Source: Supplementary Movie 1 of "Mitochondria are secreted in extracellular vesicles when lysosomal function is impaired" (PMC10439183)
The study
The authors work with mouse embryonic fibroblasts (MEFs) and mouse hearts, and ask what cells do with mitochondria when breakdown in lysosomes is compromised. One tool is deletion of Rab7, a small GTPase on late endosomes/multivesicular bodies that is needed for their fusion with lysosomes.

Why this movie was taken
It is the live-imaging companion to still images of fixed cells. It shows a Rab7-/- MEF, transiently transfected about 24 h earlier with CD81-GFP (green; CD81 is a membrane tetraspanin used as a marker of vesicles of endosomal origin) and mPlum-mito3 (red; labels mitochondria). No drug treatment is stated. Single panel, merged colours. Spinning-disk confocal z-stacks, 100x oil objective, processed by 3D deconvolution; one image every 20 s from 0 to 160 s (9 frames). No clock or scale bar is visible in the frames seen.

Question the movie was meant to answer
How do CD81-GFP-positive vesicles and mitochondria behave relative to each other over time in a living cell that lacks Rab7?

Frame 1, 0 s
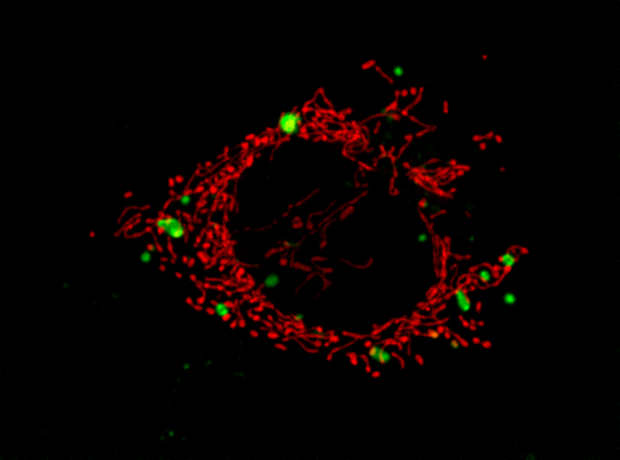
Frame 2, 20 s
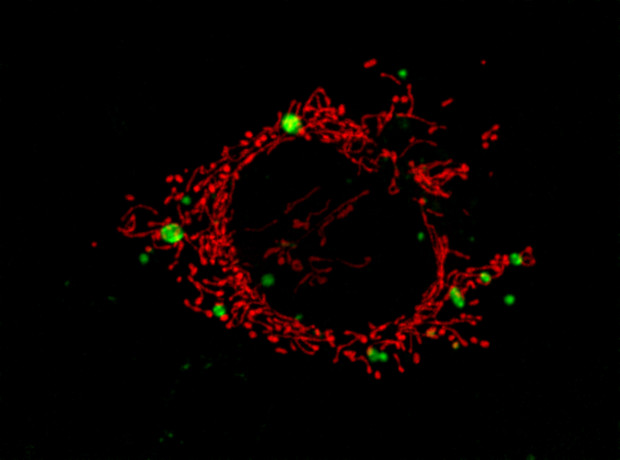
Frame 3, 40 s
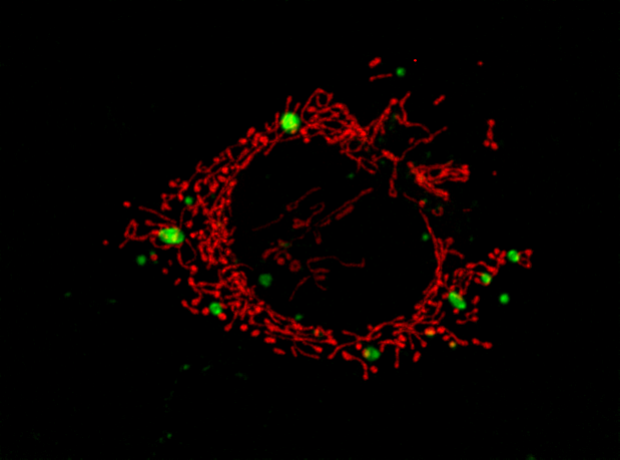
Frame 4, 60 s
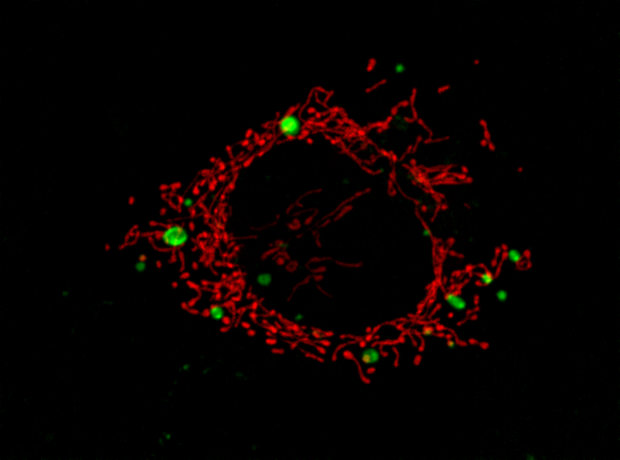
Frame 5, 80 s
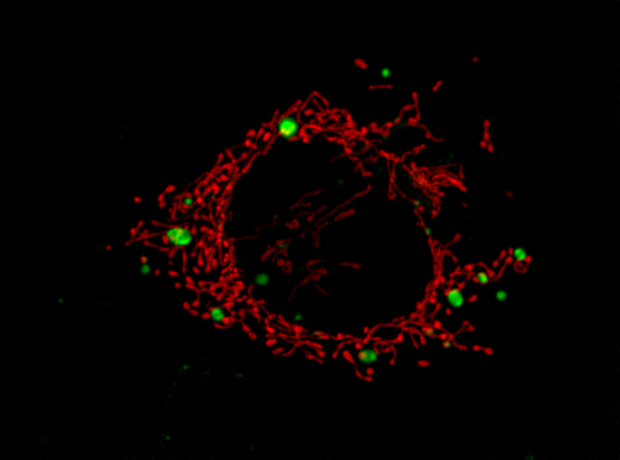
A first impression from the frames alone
A CD81-only vesicle and a mitochondrial fragment pair up stepwise, possibly with CD81 passing to the fragment. Seen: the fragment lies near the vesicle from the start, has faint CD81 specks beside it at 40 s, is overlaid by CD81 from 60 s, moves with the vesicle at 100-120 s, and appears as one capped body at 140-160 s. The partner vesicle also looks somewhat smaller or dimmer from 0 s to about 120 s while the fragment looks more CD81-positive; I judged this by eye and did not measure it. Inference: the order suggests gradual capture, with small CD81 carriers or membrane from the partner covering the fragment before the two join, rather than a single engulfment. Focus changes and misidentification across 20 s gaps remain possible.

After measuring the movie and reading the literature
Mitochondrial fragment with CD81 speck meets a vesicle
In one cell lacking Rab7, one mitochondrial fragment that already has a faint CD81 speck beside it comes to overlap a larger CD81 vesicle, an event the paper already shows, and measurements do not support CD81 passing from that vesicle to the fragment beforehand.

What could not be tested comes first. There is one event in one cell, no separate focal planes, no wild-type live movie, and nothing after 160 s. Whether the fragment truly docks with the vesicle, and by what mechanism, is untested.

Without Rab7, late endosomes fuse poorly with lysosomes, and the authors propose that mitochondria are instead packed into CD81 vesicles for secretion. The first reader singled out one fragment and one vesicle, and suggested that CD81 passes to the fragment before the two join.

The pair is real and ends overlapped at 140-160 s. The approach is late: centre distance is near 10 pixels until 100 s, then 7.7 and 3.7. Before contact the two do not demonstrably move together: their step correlation at 60-120 s is 0.52, and 4 of 15 unrelated green objects score higher.

The proposed order needs correcting. A faint CD81 speck sits beside the fragment in the first frame and follows it, with step correlation 0.87 against at most 0.38 for 15 other objects. At 60 s the speck moves over the red centre, which largely explains why the fragment turns orange.

The partner dims 39%, all by 60 s, when the speck has gained nothing (1487 to 1402). A vesicle with no mitochondrion dims 33% over that time, so bleaching and focus suffice. The same fit recovered artificial gains of 750 and 1500 units.

One measurement goes the other way. From 80 to 120 s the speck brightens relative to all 6 dim reference puncta, and by 120 s exceeds what a bleaching speck should give (1743 against 1000-1138). Focus, extra carriers or a small transfer could cause this. The vesicle loses only about 230 units from 60 to 120 s, so it is not matched by an equal loss.

Chance also remains open. A randomly placed copy of the fragment's path stays near some green object in 1.7% of trials, and about 56 fragments were available. Close overlaps exceed the shifted null in frames 8-9 but are absent in frames 3-5. The red stays off centre, so engulfment is not shown.

The source paper already shows this event: Fig. 3c row i has the same nine frames with two arrowheads becoming one, described as recruitment. It neither measures CD81 nor mentions the speck. Endosomal engulfment of mitochondria (PMC5290275) and prolonged endosome-mitochondria contacts (PMC5847334) are known. What is left is a weak hint, from one event, that the fragment already had CD81 before joining.

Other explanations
1) CD81 passes from vesicle to fragment. For: late relative gain of the speck at 80-120 s over 6 of 6 references. Against: the large vesicle loss (about 4,100 units) falls before 60 s, when the speck shows no gain (1487 -> 1402); injected gains of 750 or 1500 were recovered; the vesicle loses only about 230 units while the speck gains; a lone vesicle dims equally. About 0.1.
2) Chance overlap in projection. For: post hoc choice, no z information, no pre-contact co-motion. Against: fragments within 4 px of a vesicle centre number 3 of 60 and 2 of 58 in frames 8-9, against a shift null of 0.36 and 0.39, 95th percentile 1; but frames 3-5 have 0 of 136, so there is no steady excess. About 0.4.
3) Extra small CD81 carriers join the fragment. For: two specks flank it at 40 s; late relative gain. Against: main speck present from 0 s; sequential channel recording of a moving object could mimic flanking. About 0.2, and not exclusive of the main reading.
4) Speck gain is focus only. For: it starts with a dip (0.74 at 20 s) and other objects vary similarly (a mitochondrion-touching vesicle at (465,306) reads 1.35-1.47 with a neighbour entering its aperture). Not testable without the stack; about 0.5 for the gain itself.
5) Bleed-through. Against: median green under red <1. About 0.02.
6) Autophagosome/amphisome cargo. Fixed CD81-LC3 overlap is higher in Rab7-/- cells (Fig. 4f), so plausible; no LC3 here, untestable.

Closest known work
Nearest: PMC10439183 (opened, source) shows the same event in Fig. 3c-i. Left as new: only the measurement that the speck is there from 0 s and that the partner's loss has no matching gain.
PMC5290275 (opened passages): whole mitochondria engulfed into Rab5 endosomes in MEFs by invagination, tomogram including a half-engulfed one; same kind of capture, but FCCP/Parkin, Rab5, no CD81 time course.
PMC5847334 (opened passages): live endosome-mitochondria contacts of 3-5 min, and Rab5 relocating to stressed mitochondria; differs because Rab5 is a peripheral GTPase and CD81 spans the membrane.
PMC7616637 (opened passages): lysosomes engulf herniating inner membrane with ESCRT; stepwise live capture, but lysosomal and without matrix.
PMC8599493, PMC10890933, PMC11231261: search entries only, not opened.

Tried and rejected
Reciprocal transfer by two-component fits with injected gains: no match to the vesicle's loss. Gradual approach: distance not monotonic. Co-motion with the vesicle before contact: 0.52, exceeded by 4 of 15 unrelated tracks; my earlier statement that they move together from 60 s is withdrawn. Stable speck intensity: narrowed, since it brightens relative to 6 of 6 references at 80-120 s. CD81 near small fragments against a shifted null of about 5%: 7/56, 2/46, 10/52, inconsistent. Persistence null 1.7%, not compelling after choosing among about 56 fragments; the census of 13 linked fragments failed its positive control. Frame 8 and 9 component fits not used. The right-end vesicle turning partly orange at 160 s was not developed. Movie 2 irrelevant.

